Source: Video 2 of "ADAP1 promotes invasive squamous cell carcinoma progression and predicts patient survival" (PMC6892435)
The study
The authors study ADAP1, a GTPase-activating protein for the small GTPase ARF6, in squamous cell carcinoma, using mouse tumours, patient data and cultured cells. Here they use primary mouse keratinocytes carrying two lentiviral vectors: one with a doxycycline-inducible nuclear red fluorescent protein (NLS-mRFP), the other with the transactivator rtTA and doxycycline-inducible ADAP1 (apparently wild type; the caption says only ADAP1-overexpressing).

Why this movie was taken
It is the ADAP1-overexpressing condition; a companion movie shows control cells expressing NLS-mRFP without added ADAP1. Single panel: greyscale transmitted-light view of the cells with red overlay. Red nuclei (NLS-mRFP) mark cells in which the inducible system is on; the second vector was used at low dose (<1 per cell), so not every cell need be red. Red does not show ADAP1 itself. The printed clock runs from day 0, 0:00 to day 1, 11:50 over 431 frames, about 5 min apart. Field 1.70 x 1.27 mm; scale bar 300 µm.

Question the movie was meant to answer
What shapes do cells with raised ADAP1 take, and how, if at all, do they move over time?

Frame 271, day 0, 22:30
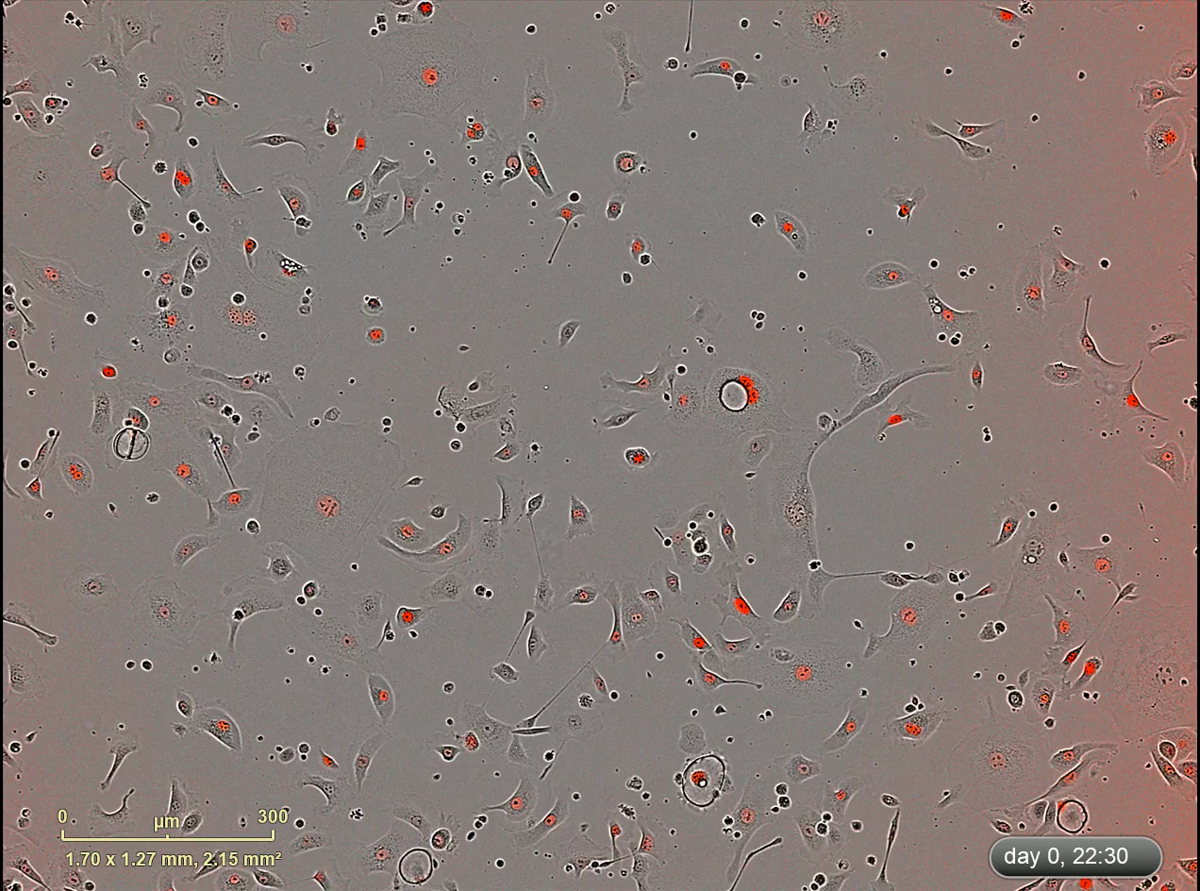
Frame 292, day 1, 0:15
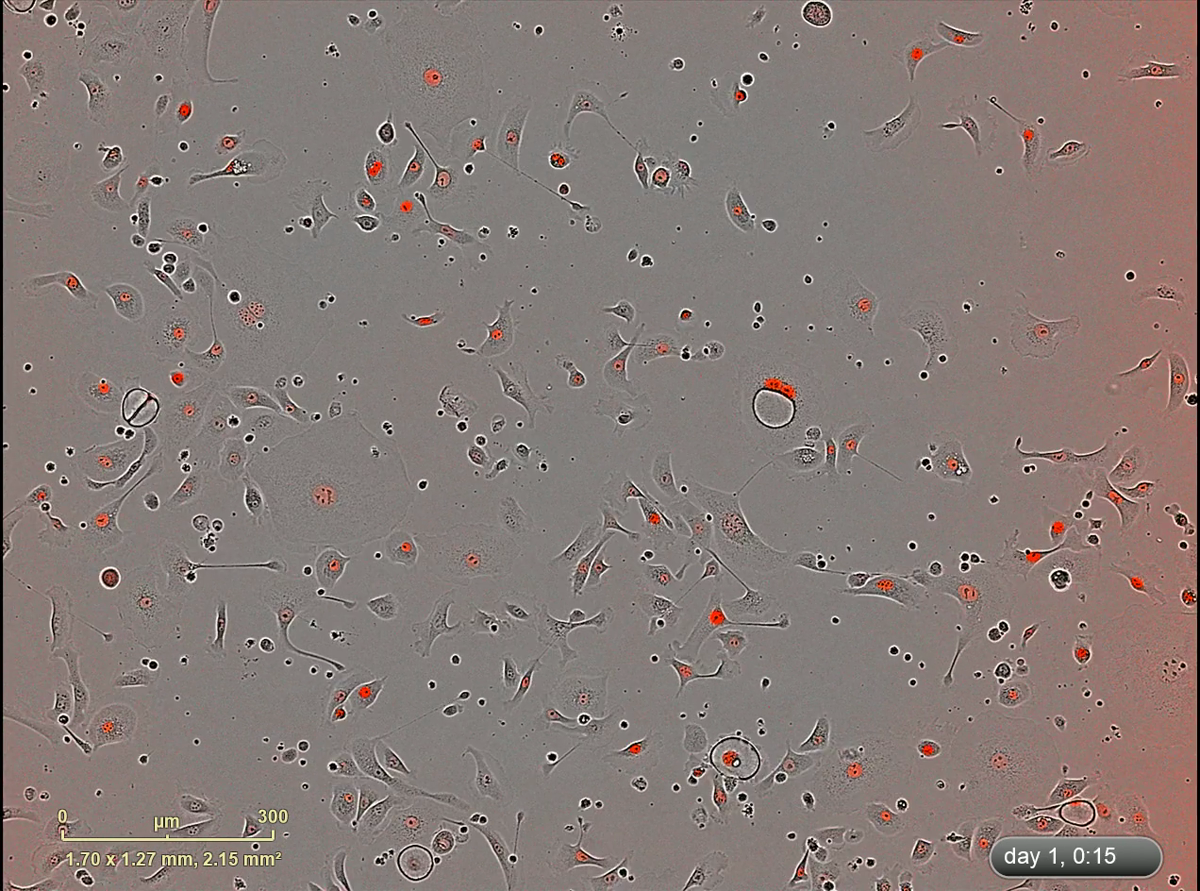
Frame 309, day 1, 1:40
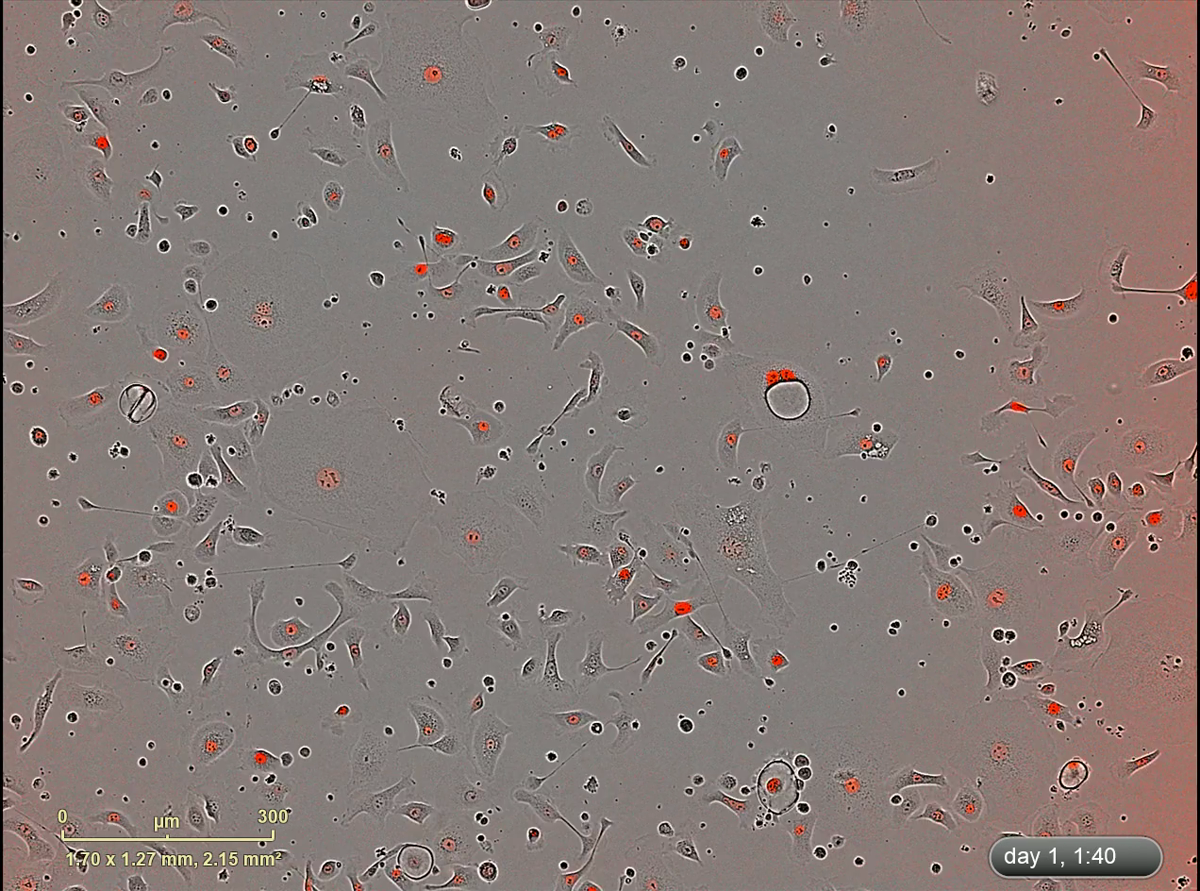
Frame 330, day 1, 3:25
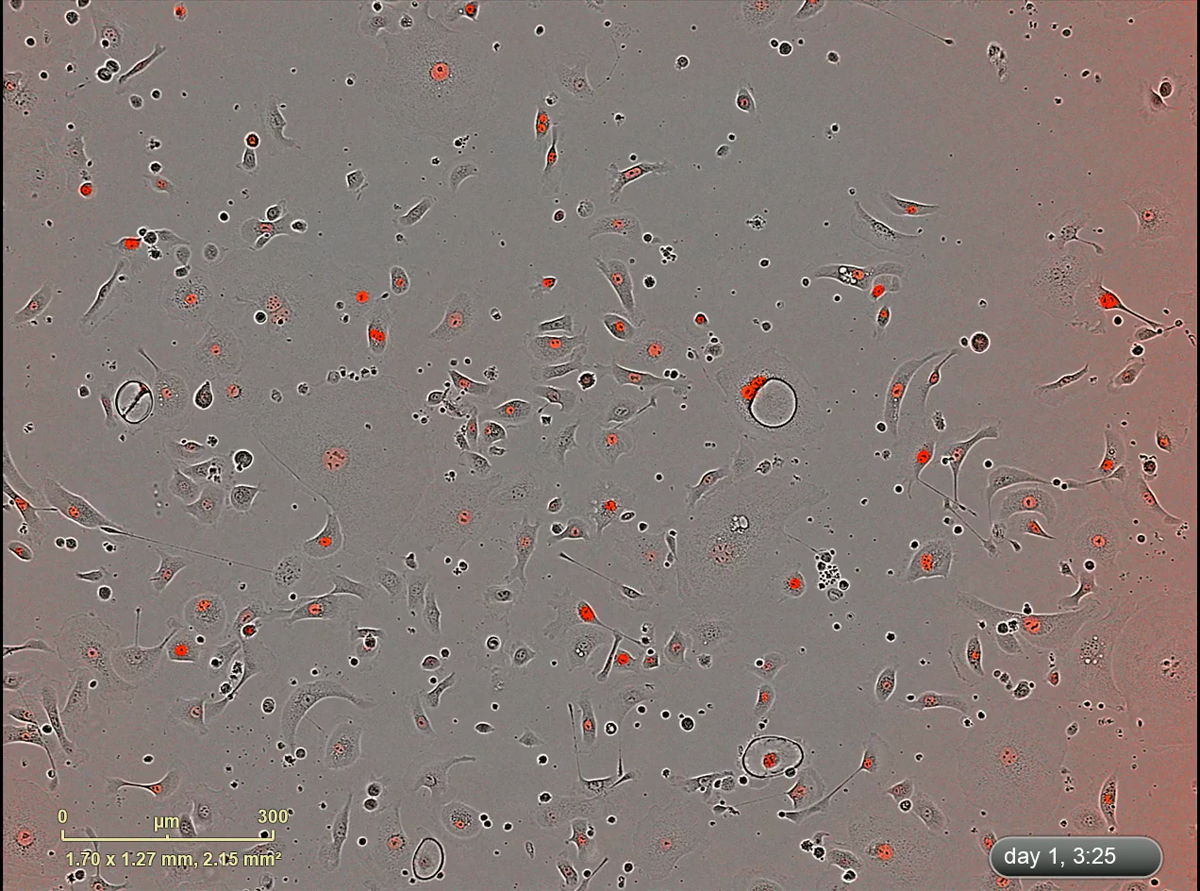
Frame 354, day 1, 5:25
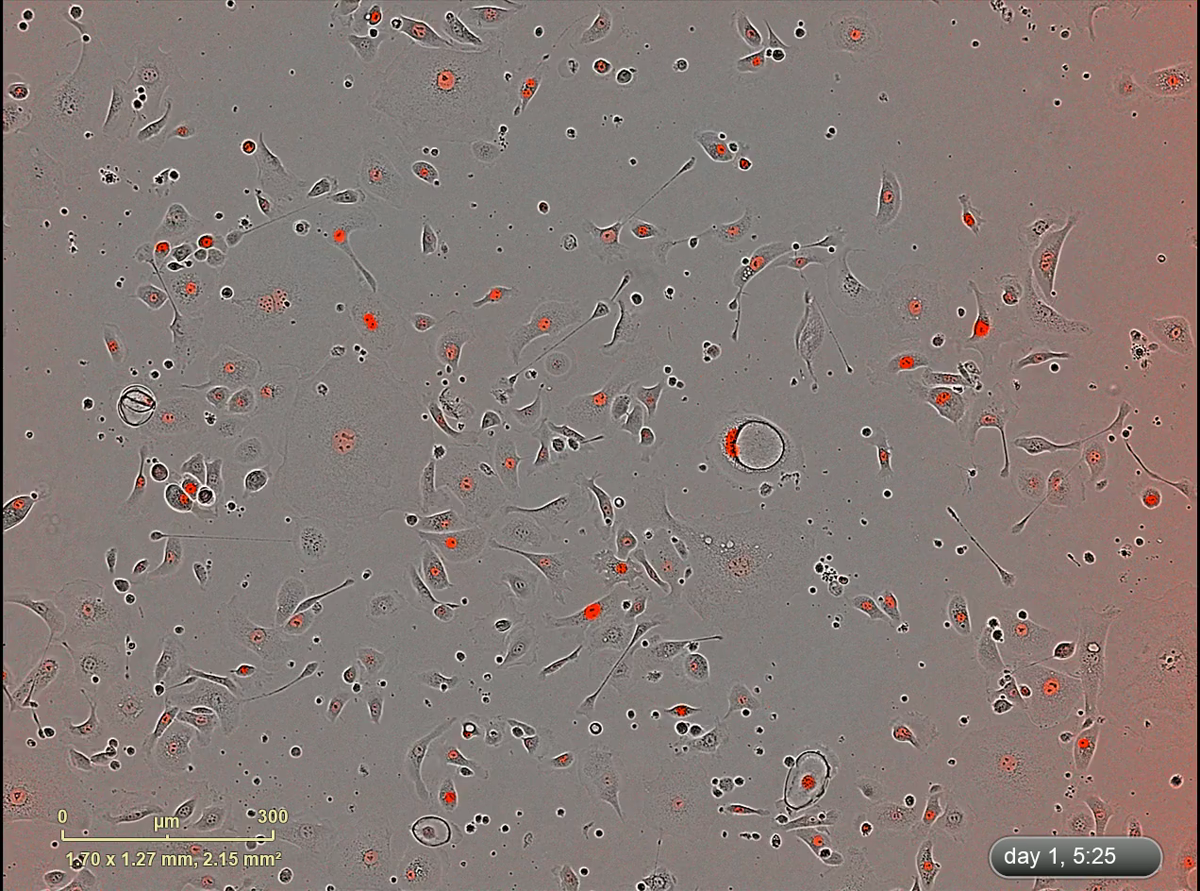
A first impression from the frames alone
The compressed nuclei travel around the giant vacuole in one direction for hours, then stop. In the sampled frames the mRFP-labelled nuclear cap lies right of the vacuole from 19:25 to 22:30, at upper right at 23:30, at the top at 0:15, at upper left by 2:35 to 3:35, at left by 4:40 to 5:40, at lower left by 6:35 and near the bottom at 7:40. It then stays at lower left to the end. That is roughly 200 degrees in one rotational sense over about 9 h with no clear reversal, and it stalls as vacuole growth slows. The notes say only that the cap shifts. Passive displacement by a swelling vacuole would not obviously give persistent rotation. Inference: dynein-driven nuclear rotation, swirling cortical actomyosin, or rotation of the whole cell could cause it. Nuclear rotation is known in spread and migrating cells, but a multilobed cap orbiting a vacuole is unusual.

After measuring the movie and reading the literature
Nuclei turn one way before the vacuole
In a film of skin cells given extra ADAP1, the paired nuclei of one cell turned counter-clockwise about two full turns, starting long before its giant vacuole formed, and 7 of 11 slow cells tracked in that film turned far in the same direction, against 1 of 27 in the control film.

What cannot be settled first: this is one field per condition, with no cytoskeletal marker or drug, so neither the motor nor a role for ADAP1 is tested.

The first reader saw a red nuclear cap travel round a giant vacuole and stop. That is correct. The cap turned +245 degrees counter-clockwise from frame 250 to 380, never slipping back more than 12 degrees, then stayed within 17 degrees.

The vacuole is not the cause. Followed back to the first frame, the cell is flat, with two touching nuclei and no vacuole, and the pair is already turning counter-clockwise. Axis and texture measurements give roughly two turns over the film. Frames 148-172 are uncertain: the nuclei overlap and may have turned back about 115 degrees. Small vesicles turn with the nuclei at frames 79-104, then scatter. The stop does not match slower vacuole growth; a neighbour was denting the cell at the time, but cause is inference.

The turning is shared. Among slow cells tracked for at least 140 frames, 7 of 11 turned more than 200 degrees, all counter-clockwise; 4 did not. The clearest are a binucleate cell and a round nucleus with one large nucleolus, both without a giant vacuole. In control, 1 of 27 did, a rounded vacuolated cell with reversals. Several measurements go the other way. Two shorter tracks in the ADAP1 film turn clockwise, and two moving cells have large clockwise runs that I did not check by eye. Absolute persistence does not differ between films as a distribution (p 0.16-0.47), and the significant comparison uses a cut-off chosen afterwards. Matching for nuclear roundness leaves 5 of 8 against 0 of 7, or 4 of 7 against 0 of 5 with a stricter limit.

The best account is active rotation generated by the cell, with the vacuole as passenger. Whether nucleus, cytoplasm or whole cell turns is open: the ring and rim correlations are weak, and one rim band moved oppositely. Related rotation is driven by actomyosin in Caco-2 cells (PMC12387757). HaCaT keratinocytes show it only after low latrunculin, clockwise (PMC6432717). True handedness here depends on the imager's view, which was not checked.

The source paper reports shape and speed, not rotation. A proper test would put control, ADAP1 and R49K cells on round islands with labelled actin, blebbistatin and nocodazole.

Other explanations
1. Vacuole swelling pushes the nuclei. FOR: cap flattened on it. AGAINST: rotation precedes it. 0.05.

2. Whole-cell turning of the focal cell. FOR: discoid, re-rounding, and nothing shows the rim standing still. Rim correlation round the vacuole was too weak to decide (0.1-0.3), with one band shifting opposite to the cap at f300-340 (-2.0 deg/frame) and no frame-by-frame link to the cap (r -0.26, -0.12). 0.25; overlaps with the best explanation.

3. Neighbour contacts drive it. FOR: the ambiguity at f148-152 and the stop near f381 coincide with contacts. AGAINST: one sign over many hours in 7 slow cells. Contacts were not scored cell by cell. 0.1 as driver, 0.5 as cause of the stop.

4. Dynein on microtubules instead of actomyosin. Not tested. 0.15.

5. The difference from control is cell shape, density or the field rather than ADAP1. FOR: control slow cells are more polarised. Partial check from a check, by hand: among cells with median nuclear aspect up to 1.28, 5 of 8 against 0 of 7 (Fisher about 0.03); under 1.25, 4 of 7 against 0 of 5 (about 0.08). So it weakens but survives. 0.5.

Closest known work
Nearest: PMC6432717 (Jalal 2019; passages opened). HaCaT keratinocytes on islands reach a radial actin pattern and never the chiral one; low latrunculin A gives clockwise swirling in 12 of 40, with clockwise nuclear rotation; fibroblast nuclei turn counter-clockwise. Same: handed nuclear rotation in keratinocytes. Left as new: it occurs without a drug or micropattern, in primary mouse keratinocytes in an ADAP1 film, over 20-35 h, and continues after a giant vacuole forms. The image sign is opposite to their HaCaT result unless views differ.

PMC12387757 (Caco-2, eLife 2025; passages opened): nuclei and cytoplasm of spread, isolated, non-migrating cells rotate clockwise from above, with no counter-clockwise cell, driven by actomyosin. Same: persistent one-way rotation in spread epithelial cells. Differs: no ADAP1, no vacuole. Image CCW equals clockwise from above only if imaged from below unflipped; not checked.

PMC6237597 (Caco-2 rotation hypothesis): abstract only. One ADAP1 search found nothing on rotation; the ARF6 and chirality search was refused, quota spent.

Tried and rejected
Vacuole as cause (rotation starts first). Slower growth as cause of the stop (367 um2/h when it stopped). Estimator bias (sign flips on mirroring; control is 13 positive, 11 negative above 90 deg). Axis-only tracking of all cells, set aside for many large jumps in some tracks, though not all clockwise runs in it are jumps. Cytoplasm co-rotation: ring shift has the nuclear sign in (263,312), at correlation 0.3, but its estimated size (about 0.7-0.8 deg/frame) is below the nuclear rate; in two other cells correlation was only 0.04-0.11. Rim correlation round the vacuole: inconclusive. A check returned nothing. Two short control tracks exceed persistence 0.5 (+246 and -369 deg, under 100 frames).

